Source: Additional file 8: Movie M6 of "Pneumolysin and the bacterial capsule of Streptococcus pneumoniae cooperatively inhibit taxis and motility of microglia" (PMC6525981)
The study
The authors expose mouse microglia, in acute brain slices and in primary cultures, to lysates of Streptococcus pneumoniae and ask what two bacterial factors, the toxin pneumolysin (PLY) and the polysaccharide capsule, do to the cells' behaviour. They compare wild-type bacteria with mutants lacking one or both factors.

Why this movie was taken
It is part of the live imaging of mixed glial cultures from newborn C57BL/6 mouse cortex, in which astrocytes form a monolayer and microglia lie on or among them. Here the culture is treated with lysate of the double mutant ∆PLY∆Cps (no PLY, no capsule), equivalent to 20 million CFU/ml. The image is greyscale, apparently transmitted light with strong contrast and no fluorescent marker; cells were kept at 37 °C and imaged with a ×10 or ×20 objective. Single panel, 24 frames, 4 min between frames (about 92 min in total). No clock or scale bar is given; the exact delay between adding lysate and the first frame is not stated.

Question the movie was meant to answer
What do the shape and outline of the microglia do over time in this lysate?

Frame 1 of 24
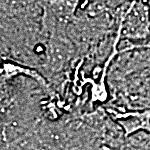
The culture pairs a flat astrocyte monolayer with microglia, the brain's resident phagocytes, lying on or among it. Microglia normally survey their surroundings by extending and retracting processes and ruffles, driven by actin turnover, and engulf what they find. The lysate used here lacks pneumolysin, which forms pores in cholesterol-containing membranes, and the capsule. It should still carry cell-wall fragments, lipoproteins and bacterial DNA, which microglia are known to sense through Toll-like and related receptors. The movie therefore asks whether these remaining components alone change microglial shape, or leave surveying behaviour intact.

At this first time point the central cell is spread and polarised, probably a microglia, though without a marker its identity rests on shape. Its compact, thick body sends out a long, forking process on one side and a short arched arm on the other, which ends among looped, finger-like folds that look like membrane ruffles. A cluster of thick, refractile lobes lies just beyond and could be part of this cell or a neighbour. Another cell reaches in with a tapering process, and a thin sheet with concave edges spreads below the central body. The low-contrast surroundings fit flat astrocytes. The central cell shows no obvious rounding or swelling, but one frame cannot show whether the folds are moving, nor whether the lysate has already acted.

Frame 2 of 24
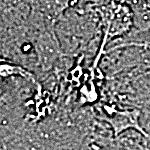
The likely microglia are actively remodelling their edges within four minutes, so this lysate has not frozen their surveying machinery. The whole field has shifted together, so only changes relative to neighbours count. The central cell's arched arm is no longer distinct, and the looped folds beside it have become a lattice of ridges around several gaps, closer to the body. Its long forked process keeps its course near the body. This fits fast actin turnover in ruffles alongside a more stable, probably microtubule-supported process.

The lobed cluster has rearranged into thinner projections, one of which rises to meet the tip of its neighbour's tapering process. The cluster may therefore be the ruffling front of that cell rather than a separate one, although two touching cells would look the same; either way it behaves as a motile cell edge, not debris. Below the central cell, an elongated structure has gathered into a compact lump, probably by retraction. A granule-rich area now covers the far end of the forked process, perhaps a spreading, vesicle-filled cell. The central body remains refractile without obvious swelling. Without an untreated comparison, lysate-driven activation cannot be separated from normal surveying.

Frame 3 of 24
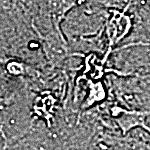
The likely microglia keep rebuilding their edges, with extension and retraction happening side by side, so their actin machinery still works in this lysate. Allowing for another shift of the whole field, the central cell's lattice of ridges has opened into longer, curved folds. The cell has also extended a new side process toward the right and several thin arms on the opposite side. The trunk and fork of its long process hold their place, which supports the idea of a stable core carrying fast-changing ruffles. The body looks somewhat broader, but it stays irregular and keeps a thin tail, so this is probably spreading rather than swelling.

The neighbour at the left has pulled in its tapering process and is now a compact ring, most likely by actomyosin contraction; rounding from injury is not excluded. The lobed cluster has lost its upward projection and put out one on the opposite side. The granule-rich area now has a thick, looped border, consistent with a motile cell that has drawn in its sheet.

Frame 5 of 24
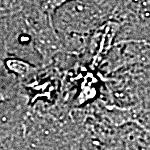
The likely microglia are still remodelling vigorously sixteen minutes in, and the left neighbour is on the move, which argues against damage. Its body, a compact ring before, has lengthened into a tapered oval and travelled more than half its own length toward the lobed cluster. Its rounding was therefore reversible contraction; injury, left open earlier, is now less likely.

The lobed cluster is motile too: relative to fixed landmarks it moved toward the central cell and the neighbour, mostly in the first four minutes, then spread into broad ridges and pointed projections away from the central cell. The neighbour and the cluster are converging, as a cell body following its own ruffling front would, though two cells approaching each other remain possible.

The central body holds its position while its margin turns over. Its upper folds briefly opened into branching arms, then drew back into a compact lattice against the body, and its side process gave way to short fingers and then a new, lower arm. Along the long process, the looped border collapsed into narrow parallel ridges and the base became beaded. Membrane withdrawal probably explains this, though early fragmentation or a focus change could look similar. The body shows no progressive swelling.

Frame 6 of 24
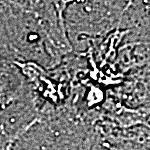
The central cell, probably a microglia, has switched from drawing its folds in to pushing them out, which shows that its actin-driven protrusion still works in this lysate. Discounting the shared field shift, its compact upper lattice has opened into a thick arm on one side of the long process and a broad ridge with finger-like edges on the other. The lower body stays in place, compact and without obvious swelling. A dark gap now separates it from these folds, so the link is either a thin neck or the folds belong to an overlapping second cell.

The beaded base of the long process again looks like a more continuous, looped stem, which weakens the earlier idea of fragmentation.

The left neighbour keeps advancing toward the lobed cluster and now trails a pointed tip behind it, probably a tail that still adheres to the substrate. The cluster has withdrawn its outward projections and raised a ridge that runs on almost directly from the neighbour's outline. That fits one polarised cell with its body behind and its ruffles in front, but contact or overlap of two cells cannot be excluded.

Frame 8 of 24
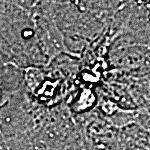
The central complex, probably microglial, has reversed from pushing out to drawing in, so protrusion and retraction still alternate within minutes. In the first four minutes its upper arm and broad ridge broke into short lobes, and the lower body tapered up toward them. The lobes then gathered into a compact, curved mass with its own bent arm, leaving a dark gap with only small spots across it. That makes a second, overlapping cell more likely, though a thin neck remains possible.

The lower body has become broader and mottled, with a thin fan at its edge nearest the left cells. I read this as flattening onto the astrocytes; mild swelling cannot be excluded. The long process straightened into parallel ridges, then became irregular again.

The left neighbour has completed its approach: it rounded briefly while still advancing, then came up against the lobed cluster, lost its dense outline and now shows a thin, granular area with fine edge lines, probably a flattened sheet. A thin line stretches out behind it, probably its trailing tail. The cluster beside it closed into a ring, perhaps a circular ruffle; uptake is not shown.

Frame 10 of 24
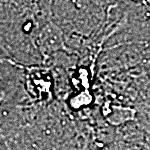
The central complex, probably microglial, keeps remodelling, and its two parts are now bridged. The upper mass first gathered into lobes around a dark centre, then, within the last four minutes, stretched into an upright column with a side arm, joined below by a thin neck. This makes one cell plausible again, though touching neighbours could look the same. The lower body has drawn in its fan and become a smooth, bean-shaped mass without net enlargement, favouring contraction over swelling.

The long process, now slender and continuous with fine distal branches, tapers beside the column without clearly joining it. It may belong to another cell, so changes at its base need not reflect retraction by the central cell.

The cell to the lower right contracted, then showed a thin-rimmed sheet, probably a renewed lamella. At the left, the lobed cluster's ring shifted inside the flat sheet's border and opened into ridges. That fits transient ruffling better than a lasting uptake compartment, and the sheet may be this cell's own lamella.

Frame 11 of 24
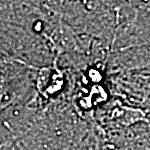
The two parts of the central complex, probably microglial, now behave in opposite ways. The upper column has shortened into a compact oval, while the lower body has opened from a smooth bean into angular ridges around a dark gap. The neck between them is gone, so two touching cells again look more likely than one, though a strand too thin to see cannot be excluded. Contraction above and renewed ruffling and spreading below would fit. The lower outline is only slightly larger, and its open, ridged form argues against simple swelling; vacuole formation is possible.

The left lobed cluster has gathered its ridges into an elongated body against one side of the flat sheet. A thin, curved process leading away from it stands out more clearly, probably by extension along a course that was already faintly visible.

The lower-right cell has lost its compact, refractile part, and its sheet now appears open at the outer end, suggesting further flattening. Remodelling therefore continues, without a shared shift toward rounding.

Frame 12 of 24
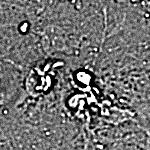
The central complex, probably microglial, has re-formed its bridge while its lower part spreads again. Allowing for the field shift, the upper oval keeps its place and its small dark spot but now tapers into a narrow neck that meets the lower ridges. Because this link comes and goes within minutes, the gap in the last note was weak evidence for two cells; one cell with a thin neck and two touching cells both remain possible.

The lower body has unfolded into a looped arch, a central finger and an arm reaching the ridges at its lower right, with finer fingers beneath. Actin-driven ruffling and protrusion probably account for this; the open, branched form argues against swelling.

The left cell has reopened its compact body into looped ridges and pushed a thick new arm toward the central complex. Its thin, curved process is no longer distinct, through retraction or loss of focus. The cell seems to be redirecting protrusion, though one interval cannot show whether it is targeting its neighbour.

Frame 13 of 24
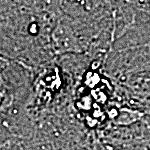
The central complex, probably microglial, has broken its smooth outlines into many thick, refractile lobes while its overall extent has grown. After discounting the field shift, the upper oval has become cleft and pitted, and a small ring has appeared at its far edge. The lower arch has thickened into a block, and the fine fingers beneath it have given way to broad lobes reaching farther out. Vigorous ruffling, with folds rising from the substrate, would explain this. Blebbing or early fragmentation could look similar, so whether the lobes rejoin matters. The rings could be circular ruffles, blebs or vacuoles; uptake is not shown. The neck is again unclear.

The left cell has withdrawn the thick arm it sent toward the complex and now bears a slender projection pointing elsewhere, which weakens the idea of targeting. The slender long process and the lower-right sheet keep their courses, so remodelling is local and there is no field-wide collapse.

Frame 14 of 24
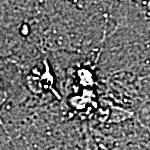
The central complex, probably microglial, has drawn its scattered lobes back together, which answers the question left open in the last note: they were mostly reversible folds rather than early fragmentation. Allowing for the field shift, the upper part is again a compact oval with small dark spots, and the separate lower blocks have merged into one looped, ridged mass. The lobes beneath have thinned into small pieces, probably folds flattening or withdrawing. The ring at the upper edge has broken up and the one at the lower right has opened into a cup, so transient ruffles are likelier than lasting vacuoles, although focus could contribute.

The left cell has become bipolar within four minutes. It has lengthened its slender projection and extended a straight, thin process on the opposite side, toward the complex, while ridges fan across its sheet. Actin-driven protrusion probably explains this. Because the cell is extending in both directions, probing fits better than targeting, and no contact is visible.

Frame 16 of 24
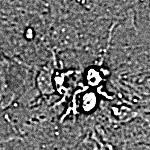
The central complex, probably microglial, has gathered its folds into two compact bodies while sending out slender processes, so contraction and protrusion are running at once. In the first four minutes the small pieces beneath it disappeared, a thin leg linked the upper body to the lower one, and the lower mass became a star with a looped lobe. Then both bodies smoothed into separate ovals, with a branched process curving round the lower one and a shorter arm opposite. The lower oval is smaller than the mass it replaced, which favours actomyosin compaction over swelling, and the new arms argue against injury. Two cells now look more likely, although which body owns each process is unclear. A larger dark spot in the upper body may be a vacuole or a fold.

The left cell withdrew its process toward the complex, briefly rounded, then opened into an angular frame. Its dense part has moved closer to the complex, leaving the thin sheet behind, so migration now accompanies probing. Contact remains unproven.

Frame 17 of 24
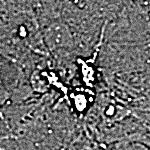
The two central bodies, probably microglial, have taken different courses: the upper one has lengthened while the lower one stays compact and has withdrawn most of its surrounding arms. Discounting the field shift, the upper oval holds its place but now sends a blunt arm outward and a tail toward the lower body. Its large dark spot has narrowed to a slit, so a fold or gap between ridges is likelier than a lasting vacuole. The lower body is slightly smaller, again without swelling. A beaded arc replaces the arms between the two, perhaps retracting processes or a thin ruffled edge; local fragmentation is not excluded.

The left cell has collapsed its angular frame into a tapered column pointing at the lower body, ending in a fork where that body's branched process had been. Directed protrusion is plausible, but contact is unproven.

The long process keeps its course, its base now bending toward the upper body, which supports a connection without proving it. The lower-right cell's refractile part has compacted again, probably by contraction.

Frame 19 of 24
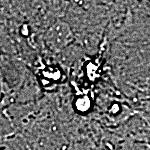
The upper central body, probably microglial, behaves as a separate bipolar cell. It first tapered into a teardrop whose tail ran past the lower body as a thick leg, while its opposite tip lined up with the long process. This favours two cells, with both extensions belonging to the upper one, though overlap could mimic continuity. Within the next four minutes the tail broke up and the long process lost its clear outer length, probably by retraction; thinning or defocus could contribute.

The lower body has rounded up without growing: it became shorter and wider while its outline area ended within a few per cent of where it began, and it edged a little away from the upper body. Cortical contraction and partial detachment would explain this better than swelling. A forked process at its top argues against complete loss of motility, if that process is its own.

The left cell withdrew its column, flattened into parallel ridges, then gathered into a compact body with curved folds, so the apparent approach was transient probing. The lower-right cell opened and compacted again. Rounding is thus more widespread, but its persistence is untested.

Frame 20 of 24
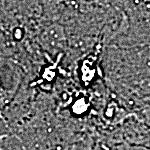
The rounding seen in the last note is easing in some cells but not in all, so a general collapse is not under way. Allowing for the field shift, the lower central body, probably microglial, stays compact: it has gained a pointed corner and a more angular outline, but its proportions and area have hardly changed. That argues against progressive swelling, yet also against real respreading. Its forked process has given way to an arc of short, separate folds, probably a thin ruffled margin around the body, although remnants of a retracting process could look the same.

The left cell has changed most: its compact body now sends two straight, thick arms away from the lower body and a beaded one from the opposite side. Renewed actin-driven protrusion probably explains this, and the spread of directions again suits probing.

The upper body holds its place and extends a looped ridge toward the remaining base of the long process, while the lower-right cell has lengthened and put out a curved arm. Protrusive machinery therefore works in at least three of the four cells; in the lower body it depends on whether the folds around it are its own.

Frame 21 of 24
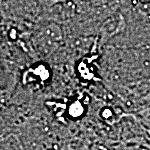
The cells are compacting their bodies while still throwing out protrusions at the margin: the left and lower-right cells have contracted again, and the lower central body never relaxed. Allowing for the field shift, that body, probably microglial, remains nearly round with one pointed corner and about the same size, which favours a contracted cortex over swelling. It has edged slightly farther from the upper body, so it is still mobile or being pulled. Its arc of short folds has given way on the left to a thick, branching arm with lobes beneath it. That fits new protrusion from a ruffled margin better than retracting remnants, although the link to the body is not resolved.

The left cell has withdrawn both straight arms into a dense, two-lobed body and now carries an arched fold on its far side. The lower-right cell has lost its curved arm and become a small sphere. The upper body has opened into ridges, with a tapered spike along the long process's course, probably regrowth, though refocusing could restore it. Whether the new rounding reverses remains untested.

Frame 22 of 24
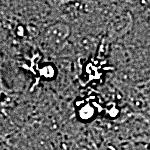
The cells' rounding now diverges, so it is not a uniform collapse. Allowing for the field shift, the lower-right cell has already lost its spherical form, opening a small loop and pushing a short arm toward the lower central body. That body, probably microglial, stays round with one pointed corner and no clear enlargement, which still favours cortical contraction over swelling. It has largely lost its long left-hand arm, probably by retraction, while a thick bar has appeared on the opposite side, almost meeting the lower-right cell. Contact is not resolved.

The left cell has rounded its body further while its arched fold has given way to a branched tree and a separate straight arm, all on the far side. A contracted body can therefore coexist with active, actin-driven protrusion.

The upper body has opened into looped ridges, with a thin, angular margin toward the lower body that suggests a spreading lamella, and a new side arm. Its tapered spike persists, making regrowth somewhat likelier than a passing focus effect.

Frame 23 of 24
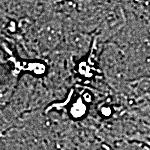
The cells pair compact bodies with long new processes, so rounding here does not mean loss of motility. Allowing for the field shift, the lower central body, probably microglial, stays in place while its pointed corner lengthens into a tapered peak, and its outline covers nearly a fifth more area than four minutes earlier. Partial respreading or mild swelling would both fit, and one interval cannot separate them. A long, curved arm now runs along its left side, where the earlier arm had largely vanished. Rapid actin assembly, or folding-up of a thin sheet's edge, would explain this; its link to the body is unresolved. On the opposite side, the bar that nearly met the lower-right cell has given way to a small ring, perhaps a ruffle, bleb or vesicle. That cell has lost its loop and arm and rounded again, so any contact was not sustained.

The left cell has replaced its branched tree and separate arm with one thick trunk and a far-reaching tip, lengthening away from the complex. The upper body has compacted around a dark spot and drawn in its side arm, but its spike remains and is more continuous, which supports regrowth.

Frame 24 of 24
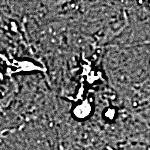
The microglia-like cells end the movie still rebuilding their edges, so this lysate, which lacks pneumolysin and capsule, has not stopped their motility within about 92 minutes. Allowing for the field shift, the left cell's body has moved about its own width away from the complex in these four minutes and become a spindle, with a forked front and a tapered rear near its former edge. That fits migration, with actin-driven protrusion ahead and actomyosin contraction behind.

The upper body has closed its dark spot to a slit and put out angular fingers. Its spike has broken into beads, so the regrowth was not sustained. The long arm beside the lower body is now an upright process nearly reaching the upper body, which may therefore own it. The small ring has shrunk to a spot, making a lasting vacuole unlikely.

The lower body has enlarged again, leaving its outline about a quarter larger than eight minutes earlier. That only brings it back to the area of the spread body early in the movie, so partial respreading is as likely as mild swelling. The lower-right cell has become angular again. Rounding has been reversible in most cells; attributing any of this to the lysate needs untreated and wild-type comparisons.

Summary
Cultured microglia lie on an astrocyte monolayer and probe it by building actin-rich folds and processes, then withdrawing them through actin turnover and actomyosin contraction. In this lysate the likely microglia kept cycling between these states for about 92 min. At 0 min the central complex was spread, with a long forked process. It rearranged every few minutes, and by 28 min had two dense parts. Meanwhile a neighbour at the left travelled more than its own length, between 8 and 28 min, to join a lobed, ruffling cluster, possibly its own front. At 48 min the complex broke into many thick lobes, which largely regathered by 52 min, so they were mostly folds rather than fragments. By 60 min two compact bodies had formed. The lower one became nearly round by 72 min and stayed compact with a pointed corner, edging away from the upper one, which held its place and kept changing arms and ridges. The long process lost its clear outer length by 72 min. The left cell probed in several directions, lengthened away from the complex from 80 min, and moved its body about one width away in the last 4 min.

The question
The movie answers this partly. The outlines remain highly dynamic: arms, ruffles and lobes appear and vanish within 4 to 8 min, with no shared collapse or steady swelling (frames 1, 8, 13, 20 and 24). Rounding does occur, and in the lower body it largely persists from frame 19 onward. That rounding came without a gain in area (frames 17 to 19), so compaction or partial detachment fits best; a late gain of about a quarter (frames 22 to 24) only restores its early area and could be respreading or mild swelling. Outlines cannot measure volume. In the paper's companion movies, Iba1-positive cells are the motile ones in mock-treated mixed cultures, which supports the identification, and isolated mock-treated microglia also make fleeting ridges and rings, so such structures need not signal injury. Other work found that pneumolysin alone turns these balanced membrane waves toward the cell centre while the cell shrinks (PMC9418233). Without a marker, a pre-lysate period or matched fields, this single movie cannot show what the lysate caused, or that missing PLY or capsule preserved motility.

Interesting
1. The lower body stays compact while processes change around it (frames 19 to 24). Its contracted cortex may coexist with a thin, ruffling sheet, or the arms may belong to the upper cell. The first is plausible: in the companion movie of isolated microglia in the same lysate, one cell compacts its body within about 4 min and then ruffles a thin sheet around it. Sparse membrane labelling with an actin reporter, plus myosin II or Arp2/3 inhibition, would separate these.

2. The left cell repeatedly extended toward the complex and withdrew, then moved away (frames 12 to 24). This could be contact repulsion, or random probing followed by migration. Confidence is low, because contact was never resolved and this is one cell. Tracking many labelled pairs against a random-motion model would test it.

3. A faint branched line remains near the long process's original course after its outer length fades (frames 13 and 24). It could be a thinned process, a retraction fibre, or an astrocyte edge that guides regrowth. Confidence is low to moderate. Microglial and astrocyte membrane labels with tubulin imaging and focal stacks would distinguish these.

